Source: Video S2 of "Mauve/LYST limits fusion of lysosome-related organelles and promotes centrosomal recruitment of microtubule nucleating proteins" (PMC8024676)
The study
Mauve (mv) is the fly counterpart of human LYST, the gene mutated in Chediak-Higashi syndrome, a disorder of lysosome-related organelles. The authors study mv mutant females and their eggs and embryos. In the egg and early embryo, the lysosome-related organelles are the yolk granules, which form in the growing oocyte from yolk proteins taken up by endocytosis.

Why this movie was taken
To follow yolk granule formation live during yolk uptake. It shows a stage 9 oocyte from an mv3/Df female (mv3 mutant allele over a deficiency that removes mv). A separate movie shows wild type. Ovaries were dissected in oil and imaged on a spinning disk confocal microscope. There is no added marker: the grey signal is the natural autofluorescence of yolk-containing vesicles. Single panel. One image every 2 min; the printed clock is hh:mm and runs from 00:00 to 03:32. No scale bar is visible in the frames supplied.

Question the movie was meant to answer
How do the number, size and arrangement of the autofluorescent granules behave over time in an oocyte lacking normal mauve function?

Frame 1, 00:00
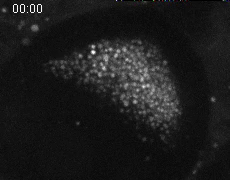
The oocyte is in early vitellogenesis and is already packed with hundreds of separate yolk vesicles. Their autofluorescence fills its crescent-shaped cytoplasm, between what are probably the nurse cells on the concave side and the follicle epithelium, the dark rim around the convex side. Both neighbours are nearly signal-free, as expected if yolk storage is specific to the oocyte.

From other work, yolk proteins made by the fat body and follicle cells pass between follicle cells, bind the receptor Yolkless on the oocyte surface and enter by clathrin-mediated endocytosis. Endosomes then fuse and mature into yolk granules, lysosome-related organelles that store the protein rather than promptly degrading it. Granule size therefore reflects delivery, fusion and fission together. LYST-family proteins are proposed either to limit fusion or to promote fission (PMC11106369), so loss of Mauve could leave fusion unrestrained, impair fission or alter maturation.

At this point most granules are small and round, with a minority larger or brighter; the brightest two sit side by side by the follicle-cell margin. The finest, densest population lies toward the follicle-cell side, where new vesicles arrive from the cortex. Some granules touch or form small clumps, but one optical section cannot distinguish fusion from crowding. The wild-type oocyte at its own start looks finer, its vesicles barely resolved from one another, so these granules may already be coarser than normal, if stage, depth and magnification match.

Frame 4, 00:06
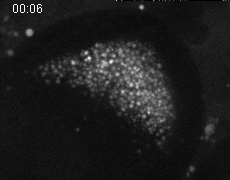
The yolk granules hold their places as separate organelles over these six minutes, with no clear fusion or fission. Two of the brightest, side by side near the follicle-cell margin, stay distinct throughout. A second pair deeper in the cytoplasm also remains two granules, although one brightens, which a small focus change could explain. This shows that contact does not lead promptly to merging, even without normal Mauve. Any excess fusion must be slower, rarer or confined to certain granules.

Most neighbours keep their relative positions while the whole egg chamber drifts, so I see no vigorous cytoplasmic stirring. In other work, the cytoplasm at stages 8 to 10A moves slowly and without coordination, fast streaming begins at stage 10B, and all flow requires kinesin (PMC2034408). Crowding probably restricts movement too.

Uptake presumably continues, but six minutes is too short to see net growth.

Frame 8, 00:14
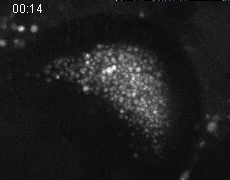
A few yolk granules in the outer part of the oocyte now gather into a tight, bright chain, the first candidate here for granule joining. At 00:06 one bright granule lay beside a fainter cluster. By 00:08–00:10 the cluster had brightened into distinct beads, and by 00:12 the granules formed a nearly continuous short bar. At 00:14 the bar is still lumpy, so I read it as close docking, perhaps with partial fusion, rather than a completed merger. Completed fusion should let the joined membranes relax toward one rounder granule.

Focus is a real caveat, since surrounding structures brighten and fade over the same minutes, so some of these granules may have entered the section rather than gained yolk. The same applies to the bright granule or clump emerging at the nurse-cell margin.

The bright pair near the follicle cells still remains two, and most granules stay small and separate. Any joining is therefore local and selective so far, compatible with loosened fusion control but not proof of it.

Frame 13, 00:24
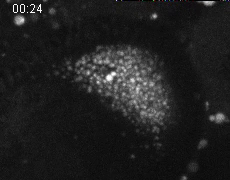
The chained yolk granules now compact into one large, round, very bright granule with a smaller one attached, the strongest sign of fusion so far. The chain is still beaded at 00:16–00:18, but by 00:20 most of its signal sits in one rounded body, and this arrangement persists to 00:24. Rounding is what joined membranes should do once their contents mix, so several granules have probably merged within minutes while the last stays docked. Beads stacking along the viewing axis could look similar.

A small granule-poor gap opens beside the pair by 00:24. Neighbours may have been absorbed or displaced, or another depth may have come into view. The section has clearly shifted, because the oocyte's thin lateral arm fades, so that fading is not yolk loss.

The bright follicle-side pair stays double through 00:18, then can no longer be followed. Most other granules remain small, so any merging is still selective. Whether it exceeds normal fusion needs the wild-type movie.

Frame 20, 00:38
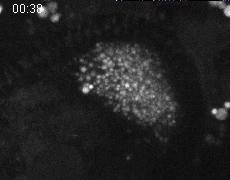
The oocyte's cytoplasm carries its large granule and smaller partner about six granule diameters to the nurse-cell margin, while the middle of the oocyte barely shifts. Granules alongside drift the same way over more than half that distance, so the pair rides a local flow of cytoplasm, perhaps with some transport of its own. That fits the slow, uncoordinated, kinesin-dependent movement known at this stage, though local deformation could do the same. Granules are thus more mobile over a quarter of an hour than the first minutes suggested.

The two granules travel together without merging: they stand slightly apart at 00:26–00:28, swing around each other, and remain distinct at 00:38. A small extra body appears against them at 00:36, and the larger granule looks lumpy, so further docking is possible but no new fusion is clear. Contact alone still does not commit these granules to fuse.

The granule-poor gap largely closes by 00:32, which favours displacement or a depth change over neighbours having been absorbed. Granules near that end now look sparser and some larger, but the receding lateral arm shows the section is still shifting, so growth is unproven.

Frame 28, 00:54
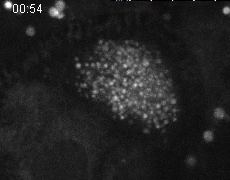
The oocyte's yolk granules remain many and separate, but they now look more distinct and perhaps slightly larger, with fewer of the finest vesicles blurring the gaps, especially toward the nurse cells and the lateral end. Slow coarsening by fusion, with continued yolk delivery, could produce this. So could a deeper or shallower section, and the changing nurse-cell outlines and vanishing lateral arm show that the plane is still moving.

The large granule and its partner leave this section: the larger fades by 00:44 while the smaller stays bright, and both are gone by 00:46. No spray of small granules replaces them, so movement out of focus is likelier than fission. The pair is much brighter than the other yolk, but the granules beside it drifted the same way, so it probably lay within the oocyte's cytoplasm.

Deeper granules brighten and fade within a few minutes, too briefly to indicate yolk gain. A single bright granule near the nurse-cell margin persists without joining a neighbour, so no merger is convincing here.

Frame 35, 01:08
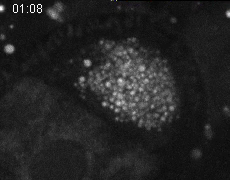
The oocyte now holds a few yolk granules clearly larger than the small majority, and one of them probably forms by a visible fusion in mid-cytoplasm. Two granules stand apart at 01:02, touch at 01:04 and make a single oval body by 01:06; at 01:08 it is still uneven, brighter at one end, so mixing may be incomplete or one partner may lie slightly deeper. Another large granule, toward the follicle-cell side, can be followed from 00:54 and becomes steadily more distinct. Such persistence argues against brief flicker, although continued yolk delivery or a change of depth could contribute. Fusion of neighbours, perhaps unrestrained without Mauve, is the simplest reading.

Close contact still does not guarantee merging: a bright cluster that forms nearer the nurse cells around 01:00 loosens and dims by 01:06 rather than rounding up. The single granule at the nurse-cell margin shifts along that border without joining another, consistent with slow cytoplasmic flow or deformation of the oocyte.

A brighter body beside it appears only at 01:08, too abruptly for growth, so it probably entered the plane. Nurse-cell outlines also sharpen, so the section is still moving.

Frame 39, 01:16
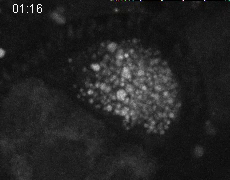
The oocyte now gives its strongest sign of yolk granule fusion, with a few granules enlarging while most stay small. In mid-cytoplasm, where a large granule stood at 01:08, a broader, dimmer body is visible at 01:10. It becomes lumpy beside neighbours by 01:12–01:14 and is a compact, nearly round granule a little over twice as wide as most by 01:16. That order fits docking, fusion and rounding, although a fainter neighbour remains separate and the parents cannot all be traced.

Toward the lateral, nurse-cell end, a small granule touches the bright one at 01:14, and by 01:16 the two form one elongated body, either tightly docked or starting to fuse. The bright granule drifts with nearby yolk, so it probably belongs to the oocyte.

Unrestrained fusion without Mauve could explain this. Nurse-cell outlines fade, however, so depth change may contribute to the apparent growth.

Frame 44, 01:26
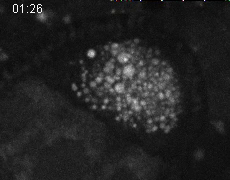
The oocyte is probably completing fusion of yolk granules: irregular bodies round up within minutes and then stay single. The elongated, lumpy body in mid-cytoplasm broadens by 01:18, becomes one large round granule by 01:20 and holds that form to 01:26. Nearer the follicle-cell side, a loose cluster condenses by 01:22 into a second broad body, but a bright spot persists within it, so a small granule may be overlying it or not yet mixed.

The large granule that formed by 01:16 persists without splitting, although it looks slightly smaller by 01:26, perhaps from a depth change. This persistence supports a true merged organelle over a transient clump. The touching pair nearer the nurse cells also becomes one round, bright granule by 01:20, then shifts to the oocyte edge. It dims at 01:18, so its fusion is less certain.

Most granules remain small, so fusion still looks selective. Without Mauve, a missing brake on fusion could produce this, but weak fission could also preserve such large granules.

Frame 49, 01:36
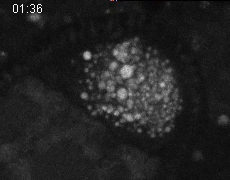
The oocyte now maintains two large, round yolk granules in mid-cytoplasm, so fusion products are stable here over many minutes. The larger becomes smoother and slightly broader by 01:32–01:34. The other dims at 01:28–01:30, then returns rounder and sharper, probably through a focus change. Neither visibly splits, which fits persistent fusion products, weak fission, or both.

The larger granule carries a small pointed projection by 01:36, perhaps a small granule docking or starting to fuse; a tubule budding off would look similar. A tiny bright granule touches the second at 01:34 and is gone at 01:36, but its host does not clearly grow, so absorption is only possible.

The broad body nearer the follicle cells joins a neighbour in an irregular clump that has not rounded, so my earlier reading of it as nearly completed fusion was too strong. Along the nurse-cell side, granules line up beside a narrow granule-poor strip yet mostly stay separate, suggesting slow flow or local deformation rather than merging.

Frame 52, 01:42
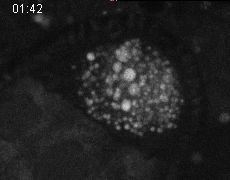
The oocyte probably completes a fusion here, as the pointed projection on its largest yolk granule is taken in. It shortens to a blunt shoulder by 01:38, and the granule is nearly round by 01:40 and stays so at 01:42. This favours a small granule merging and its membrane relaxing into the host over a budding tubule, since nothing is seen to detach, although the small granule could have slipped out of focus.

The second large granule drifts about its own diameter toward the nurse cells, while a third broad, dim granule emerges between the two. It appears diffuse before sharpening, and no parents converge on it, so it probably rose into the section. The irregular clump at the oocyte edge also becomes rounder, making its fusion more plausible again.

Small granules beside the second large one stay distinct, and the row along the nurse-cell side loosens into separate granules. Without Mauve, contact still does not guarantee merging, but large granules persist without visible fission.

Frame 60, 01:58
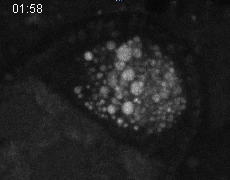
The oocyte probably completes two more fusions as it comes to hold four large yolk granules through its mid-cytoplasm and edge. The granule nearest the nurse cells stretches into an oval at 01:46–01:48, then rounds up and stays about 15% wider, roughly half again its earlier volume, as absorption of a small neighbour would produce. The third, dim at 01:42, takes a small bright granule against its side at 01:44–01:46; by 01:48 their boundary is gone, and the host is wider, though it keeps a notched, bright shoulder to 01:58, so mixing looks slow. Rising focus brightens it too and may account for part of the change. The irregular clump at the edge rounds into the broadest granule by 01:58, while one neighbour beside it remains separate.

These large granules lie close together for many minutes without merging, and none visibly splits, so even without normal Mauve, proximity is not enough. Toward the nurse cells, some medium granules stand out and the gaps look wider, as coarsening would predict, but the section is still shifting.

At the lateral edge, a bright granule gives way to a small cluster at 01:44 and a bright body is back by 01:56. Fission then refusion is possible, but exchange of granules in the plane is likelier.

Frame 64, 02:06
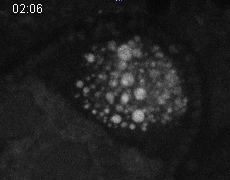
The oocyte may complete more yolk granule fusions here, each taking only a few minutes. The large granule nearest the one at the edge has a smaller lobe against it by 02:00–02:02, becomes a single oval by 02:04 and is nearly round at 02:06. That sequence fits docking, merging and membrane relaxation, but the granule is no wider afterwards, so the lobe could equally have slipped out of focus. The shoulder noted at 01:58 on the next large granule is also gone by 02:00, and the host stays round. Between these and the nurse cells, a lumpy cluster condenses into one compact, still oval body by 02:06, the likelier merger.

The granule at the edge and its neighbour remain separate, so fusion is still selective without normal Mauve. No large granule visibly splits. The mid-cytoplasmic granules drift along the nurse-cell side while the edge granule barely moves, indicating slow internal flow or deformation that could bring partners together. Gaps among granules widen there, consistent with coarsening, but focus changes may contribute.

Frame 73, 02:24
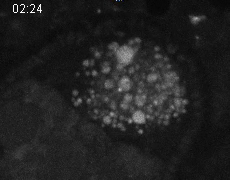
The oocyte's largest yolk granule, at the edge, now probably fuses with the neighbour that had stayed separate beside it for many minutes. The two lose their boundary by 02:12, form a lopsided, roughly triangular body through 02:16–02:20, and tighten by 02:24 into one broader, rounder granule with a short tail. Merging membranes would relax this way, here over more than ten minutes, slower than earlier cases, perhaps because of its size or several partners joining. Long contact can thus precede fusion, though overlap in depth could mimic part of this.

The compact body I called a likely merger at 02:06 is round by 02:08, but elongates by 02:20 and looks like two dim lobes at 02:24. Fission is possible; however, the large granule beside it dims too, so a shifting section is likelier, and that merger is less secure. A tiny bright granule stays against the central large granule from 02:18 without being absorbed, so fusion remains selective without normal Mauve.

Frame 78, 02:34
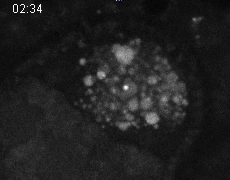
The oocyte probably completes another quick yolk granule fusion, at its lateral margin. Two medium granules touch at 02:30, form one round body by 02:32 and stay single at 02:34, and the product is wider than the brighter partner was, as expected if docked membranes merge and relax, although one partner slipping out of focus could look similar. The two dim lobes seen deeper in the cytoplasm at 02:24 become one oval by 02:26–02:28 and round up by 02:30. That argues against lasting fission and strengthens the earlier merger.

The largest granule loses its tail and rounds up by 02:30, then gains a shoulder by 02:34 where a neighbour presses against it, probably docking.

The tiny bright granule now overlies the dimming central granule yet stays compact, so their contents have not mixed. It may simply sit above a host leaving focus. Along the nurse-cell border, small granules gather around a medium one in an irregular clump that has not rounded. Without normal Mauve, fusion continues but remains selective.

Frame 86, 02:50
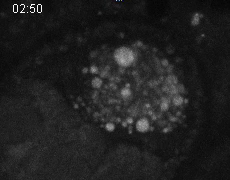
The oocyte's largest yolk granule probably completes another fusion by taking in the neighbour pressed against it. The shoulder flattens into a broad oval by 02:40, and the granule is smooth and round by 02:44–02:50. The rounded granule keeps the area that host and shoulder covered together, about a tenth more than at 02:34's approach, which favours absorption over the neighbour slipping beneath. Along the nurse-cell border, the irregular clump gives way by 02:40 to one compact, round granule, but it is no wider than the medium granule the small ones had gathered around, so they have more likely moved away than fused.

A medium pair at the oocyte's lateral side shows the limits of such evidence. The two appear to merge at 02:40, yet come apart by 02:44–02:50, so they probably passed over each other; brief docking is possible. The larger of the two, itself the product of the merger at 02:30–02:34, stays one round body through this encounter, which supports that earlier fusion.

The tiny bright granule dims abruptly after 02:44, while the granule beside it does not brighten, so loss of focus is likelier than mixing. Several mid-cytoplasmic granules fade too, without visible fission. Small granules briefly lined up beside the nurse cells stay separate, so fusion remains selective without normal Mauve.

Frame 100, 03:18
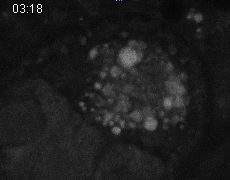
The oocyte mostly maintains its enlarged yolk granules over these 28 minutes, with no secure new fusion and no visible fission. The largest granule stays round, bright and the same width, as does the second large one near the nurse cells, supporting stable storage organelles over transient clumps. A dimmer body overlaps the largest from about 03:04 and forms a clear shoulder by 03:14–03:18; it may be docking or lie at another depth.

At the lateral side, the smaller of the two granules that had crossed now meets a different, small granule. They form an elongated body at 02:54 and a compact granule by 02:58–03:00, but it ends no wider than before and another small granule sits beside it, so merger is unproven. In mid-cytoplasm, two granules meet at 03:04–03:08 and give way to one broad, dim body by 03:14. Fusion is possible, but fading makes defocus, or a deeper granule coming into view, equally likely.

A medium granule sharpens beside the second large one without joining it, so contact still does not ensure fusion without normal Mauve. Large, dim granules now crowd together along the follicle-cell side, where only fine granules stood earlier, while the interior looks sparser. Coarsening would predict both, though focus drift probably contributes.

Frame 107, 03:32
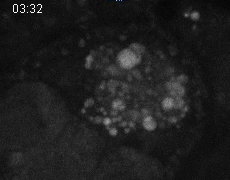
The oocyte ends the movie with a few very large yolk granules among many small ones, as ongoing selective fusion with little fission would produce. The largest stays round while its dimmer neighbour remains a distinct lobe, so the two are at most docked, or lie at different depths. The second large granule near the nurse cells also persists. Along the follicle-cell side a bright, round granule more than twice a starting granule's width stays pressed against a packed group of large, dimmer ones without joining them.

Beside the nurse cells, a loose clump gives way to one compact granule by 03:22 that lasts to 03:32, a possible quick fusion. In mid-cytoplasm, probably the same broad body I described at 03:14 becomes smaller and brighter by 03:28. It is still lumpy, so its members may be docked, or it may be coming into focus. At the lateral edge, a granule that came into view separately elongates and shows two lobes by 03:30–03:32; docking, partial fission or overlap would look alike.

In the wild-type oocyte, granules stay fine and evenly packed for about three hours of yolk uptake and none reaches this size. The coarsening is therefore a difference associated with losing Mauve, as expected if Mauve normally restrains fusion, although weak fission remains an alternative.

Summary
In other work, the stage 9 oocyte takes up yolk proteins by Yolkless-dependent endocytosis and matures the endosomes into storage granules (PMC10898735). Granule size reflects delivery, fusion and fission. This mauve-deficient oocyte begins with hundreds of small, crowded granules (00:00) and still looks much the same at 00:38, apart from one bright cluster that probably compacts into a large granule by 00:24 and later leaves the section. From about 00:54 it coarsens: two granules join by 01:06, clusters round up between 01:10 and 01:26, and four large granules occupy the mid-cytoplasm and edge by 01:58. The largest, at the edge, probably gains a neighbour between 02:08 and 02:24, and another by 02:50, then stays stable. By 03:32 a few very large granules remain among sparser small ones. Docking, merging and rounding best explain this, usually within minutes. Many touching granules never merge, and no large granule clearly splits. The section drifts throughout, so individual fusions are less secure than the overall trend.

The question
Without normal Mauve, granules become fewer in the section and much larger, and the arrangement changes from a dense, nearly uniform packing to scattered large bodies among small ones (00:00, 01:36, 02:24, 03:32). The granules that can be told apart fall to about half, and the largest ends about four times as wide as a typical starting granule, too great a change for focus alone. The best fusion candidates are at 01:02–01:06, 01:10–01:20, 01:44–01:54, 02:10–02:24 and 02:28–02:34. In the separate wild-type movie the granules stay fine and evenly packed through 03:04, while the oocyte grows and none becomes large, so the coarsening is abnormal. The movie answers clearly for size and arrangement but only partly for number, because one drifting plane cannot count the whole oocyte. It supports excess fusion, but weak fission is not excluded; both have been proposed for LYST-family proteins (PMC11106369).

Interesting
1. Coarsening seems to spread across the oocyte. At 01:36 the cortex facing away from the nurse cells is still fine-grained; by 03:32 large bodies crowd there too. Newly delivered vesicles may need to mature before fusing. Active Rab5 also enlarges yolk granules in other work (PMC10898735), so early endosomal fusion could contribute. Confidence is low to moderate, because the section drifts. Test with three-dimensional imaging and pulse-labelled yolk plus Rab5 and Rab7 markers.

2. Fusion is selective. Some neighbours merge within minutes, while others touch for much longer without merging, so tethering and fusion may be separate steps, with Mauve perhaps affecting only one. Confidence is moderate, since overlap in depth mimics contact, as when a lateral pair seemed to merge at 02:40 and then came apart. Test with a granule-membrane marker, photoactivated contents to detect mixing, and SNARE or HOPS knockdown.

3. The largest granules are at least as bright as small ones, although their volume would equal roughly eighty starting granules. Merging may therefore conserve yolk concentration instead of swelling granules with fluid. Confidence is low, because small granules are blurred and look dimmer. Test with tagged yolk protein and electron microscopy.

